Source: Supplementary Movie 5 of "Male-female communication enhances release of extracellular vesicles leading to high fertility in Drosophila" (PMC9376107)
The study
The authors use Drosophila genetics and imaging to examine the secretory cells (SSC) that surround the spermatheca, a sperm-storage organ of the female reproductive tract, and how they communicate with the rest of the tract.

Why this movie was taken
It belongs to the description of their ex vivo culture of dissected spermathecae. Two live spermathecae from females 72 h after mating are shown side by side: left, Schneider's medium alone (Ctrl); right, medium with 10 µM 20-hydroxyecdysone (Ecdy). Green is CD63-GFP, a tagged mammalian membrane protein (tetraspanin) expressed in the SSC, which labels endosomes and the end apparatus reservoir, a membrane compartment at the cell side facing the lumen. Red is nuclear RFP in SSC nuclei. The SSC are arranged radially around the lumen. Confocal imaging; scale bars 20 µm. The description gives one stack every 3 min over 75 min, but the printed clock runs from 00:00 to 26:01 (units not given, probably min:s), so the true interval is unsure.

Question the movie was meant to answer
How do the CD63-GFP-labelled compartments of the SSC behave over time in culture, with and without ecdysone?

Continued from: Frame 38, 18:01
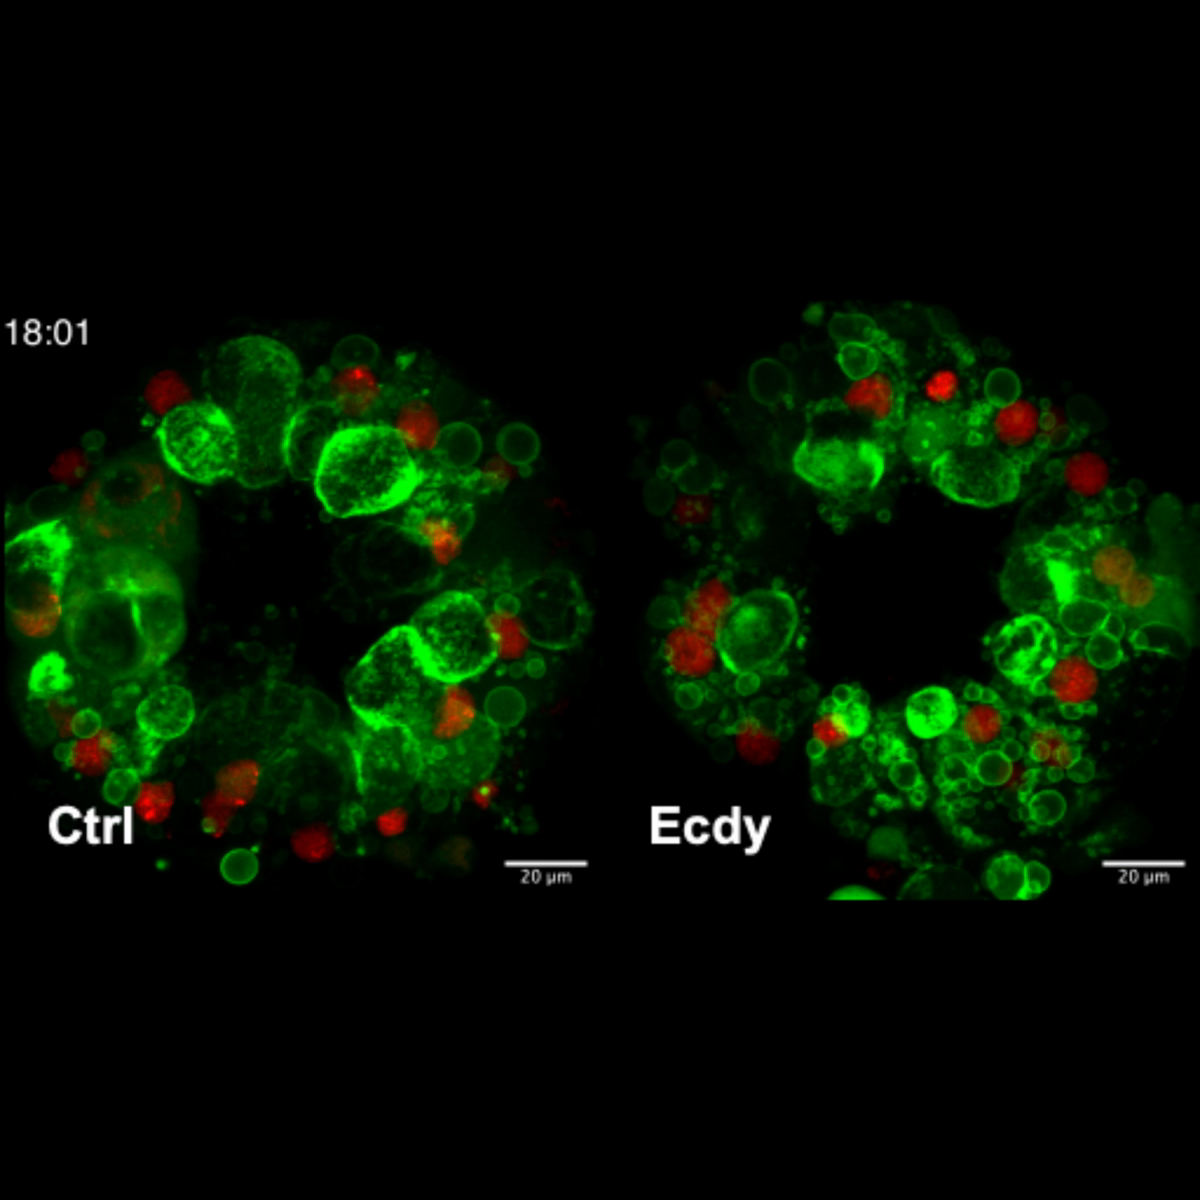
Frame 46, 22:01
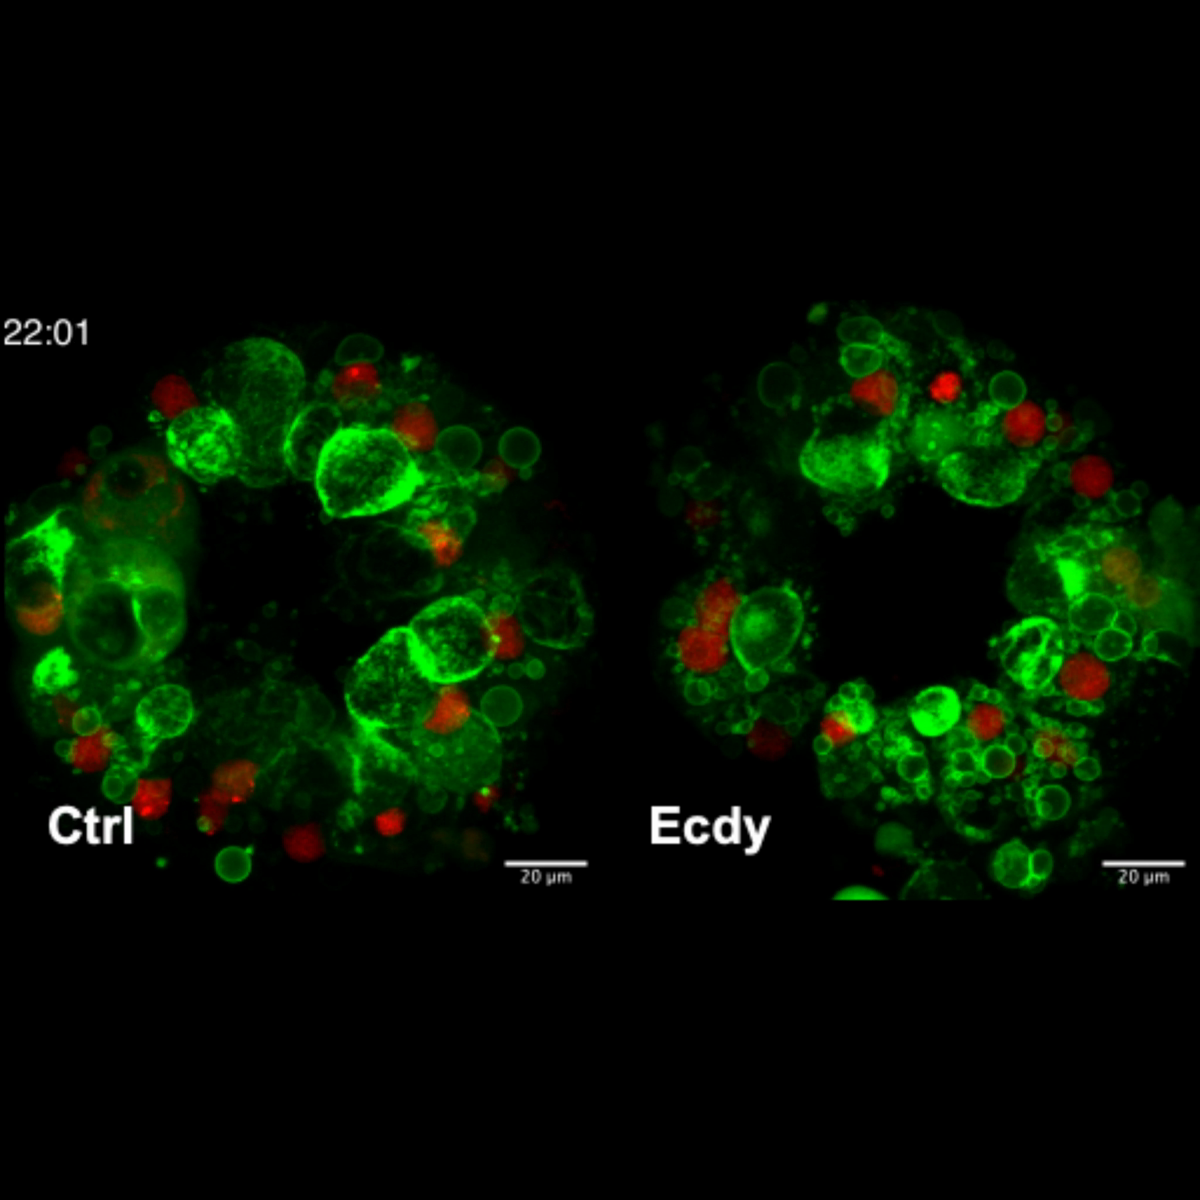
A control profile below the paired lumen-facing reservoirs changes shape over the last two stacks while those reservoirs hold theirs. It is rounded and pale, with small CD63 rings inside. By 21:01 a membrane arc stands out along one side, and by 22:01 CD63 is drawn into a bright, irregular band with a dark gap opening against the neighbouring cell. The change is local, because the touching reservoir and nearby nuclei barely alter, so loss of contents or detachment from the neighbour fits better than a shift in focus. Canal discharge and leakage cannot be told apart.

The speckled ball beside the stressed-looking cell shows no new collapse. Its clear rim at 18:01 lasts only one stack and the granular pattern then returns, so that rim was mostly a change of section level. The condensed dome at the outer edge remains a spiky wedge and does not refill.

The ecdysone-treated gland shows slow change only. Its vesicle rings remain separate and the partly deflated reservoir persists without clear refilling. A lumen-facing reservoir next to the older crescent carries thicker CD63 strands and is narrower than before, which could reflect membrane folding inward as volume falls. Peripheral nuclei continue to leave the section, so sliding of the gland may contribute to such narrowing. One gland per condition cannot establish protection by ecdysone.

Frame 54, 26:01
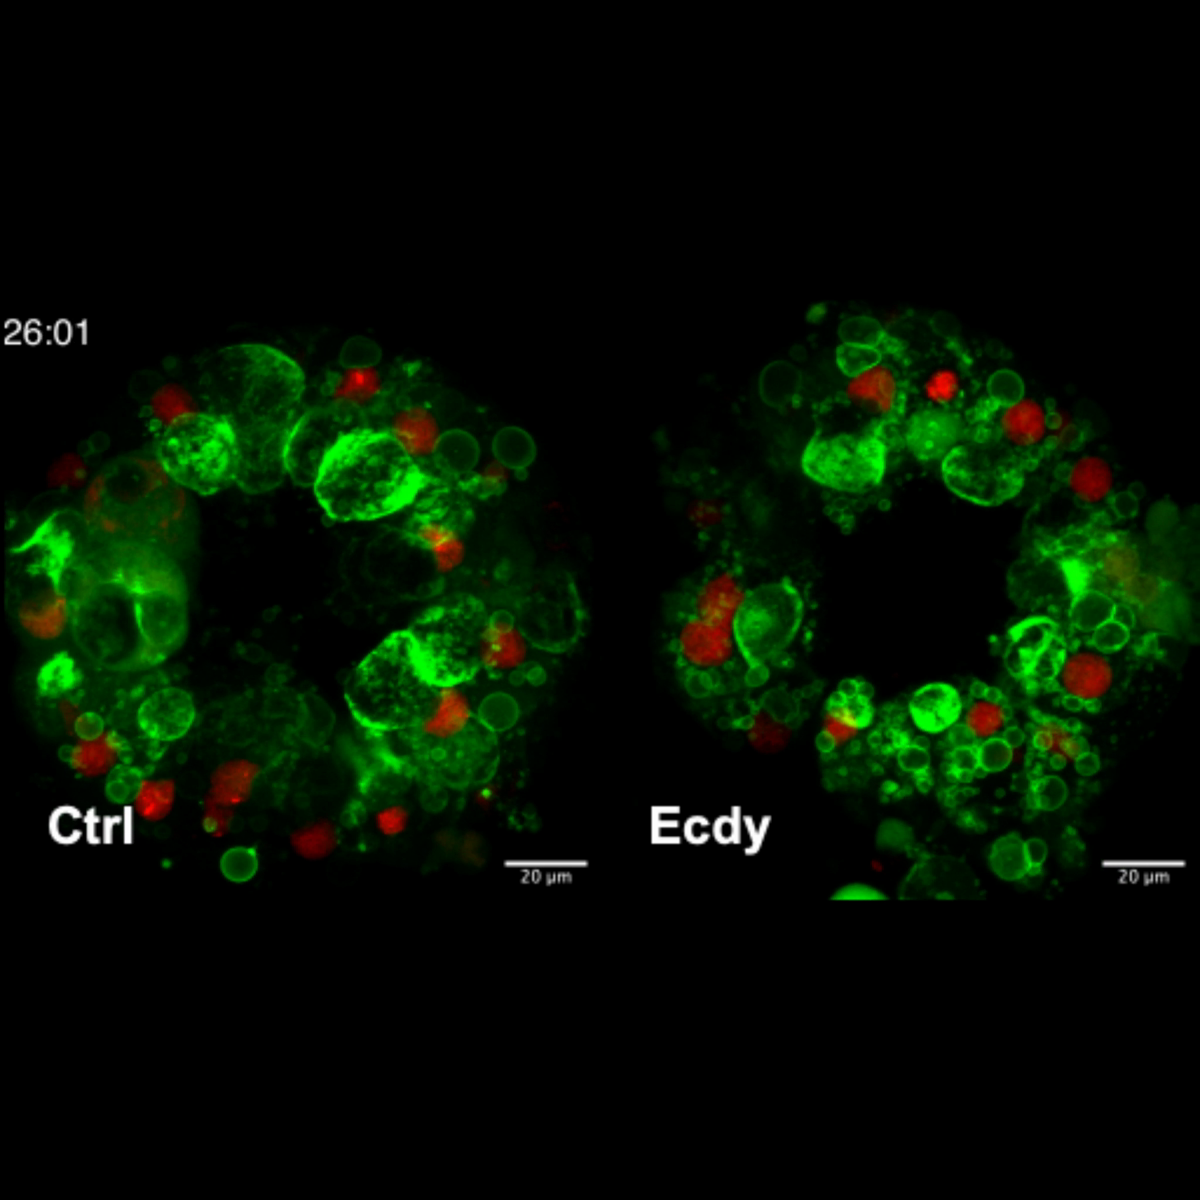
No SSC reservoir newly collapses in either glands' last stacks; the system ends with earlier changes persisting. In control, the upper of the two touching reservoirs keeps its rounded outline and its place beside its nucleus. Its outer wall thins and breaks into granules while CD63 stays concentrated where it meets its neighbour, so membrane is reorganised or the section has shifted slightly, without clear volume loss. The profile below the pair keeps its bright, irregular folds, and the dark gap beside it stays open, so that change was lasting. The sac beside the stressed cell remains round, and the outer dome stays a spiky wedge.

Across the control gland, a bright lumen-facing reservoir keeps its size while its rim becomes coarser and patchier, which also suggests membrane reorganisation or altered focus rather than emptying.

In the ecdysone-treated gland, the oval and partly deflated reservoirs persist and vesicle rings mostly remain separate. A further lumen-facing reservoir, round at the start, is now shallower, about 13 µm deep compared with 17 µm, and its nucleus-facing wall is curled and discontinuous. This again fits slow loss of volume, although fewer nuclei now lie in the section and tilt may contribute. Overall, SSC compartments change individually in both glands. Control shows more sudden losses and ecdysone more gradual ones, but with one gland each and unequal starting condition, that is not evidence for an ecdysone effect.

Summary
The SSC surround the sperm-storage lumen, and each is thought to secrete into a reservoir that drains through a cuticular canal. CD63-GFP shows large reservoir-like sacs toward the lumen, 15 to 23 µm across and so probably dilated, and smaller vesicle rings nearer the nuclei. These compartments change cell by cell, without a gland-wide wave. In control, an outer sac crumples around 04:00, a dome condenses from about 09:00 into a wedge, and a profile below two paired reservoirs is drawn into folds by 22:01. With ecdysone, one reservoir turns gradually into a crescent by 06:01, another deflates from 11:00 to 14:01 and stays shallow, a third slowly flattens, and one unfolds into an oval. Most vesicle rings stay separate. Three cells look damaged: one control cell disperses its nuclear RFP by 06:01, another loses diffuse GFP between 07:00 and 08:00, and an SSC region at the edge of the ecdysone gland clears between 08:00 and 10:01. Folding probably reflects loss of contents faster than membrane retrieval, but canal secretion, leakage and rupture cannot be separated. Each clock unit brings about one new stack, so real duration may be near 75 to 80 min.

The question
The movie answers partly. It clearly shows that CD63 compartments are dynamic in both conditions: most persist, while individual large ones condense, deflate or unfold. The frames at 00:00 and 06:01 show condensation in both glands and unfolding with ecdysone; 10:01 shows cell changes in both; 14:01 and 18:01 show partial deflation with ecdysone; 22:01 shows a late local change in control. Widespread fusion and gland-wide emptying are not seen. Control has more sudden losses and ecdysone more gradual ones, but control cells looked stressed at the start, the ecdysone gland slides slowly through the section, and there is only one gland per condition. An ecdysone effect is therefore not established. Nor is secretion, because the contents are unlabelled.

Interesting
First, neighbouring reservoirs behave independently: with ecdysone, one becomes a crescent by 06:01 while the reservoir touching it stays full. Each SSC may control its own discharge, or fail alone. Independence is fairly certain; the cause is not. Labelling a secreted cargo and the canal, with full 3D volumes, would separate secretion from leakage.

Second, cells fail in two ways. One control cell loses diffuse GFP within one stack, yet its compartment outline persists (06:01 versus 08:00), which suggests plasma-membrane rupture releasing soluble GFP. An ecdysone-treated region instead darkens over about three stacks, leaving scattered puncta (06:01 versus 10:01), which fits swelling. I am moderately confident in the first and less in the second; a membrane-impermeant DNA dye, added during imaging, would test both.

Third, CD63 coarsens steadily from a fine mesh into thick strands in one lumen-facing ecdysone reservoir (00:00 to 26:01), while it narrows from about 19 to 13 µm. Surplus membrane may be folding inward as volume falls. Confidence is low, since tilt could contribute; an F-actin reporter followed by electron microscopy would help.

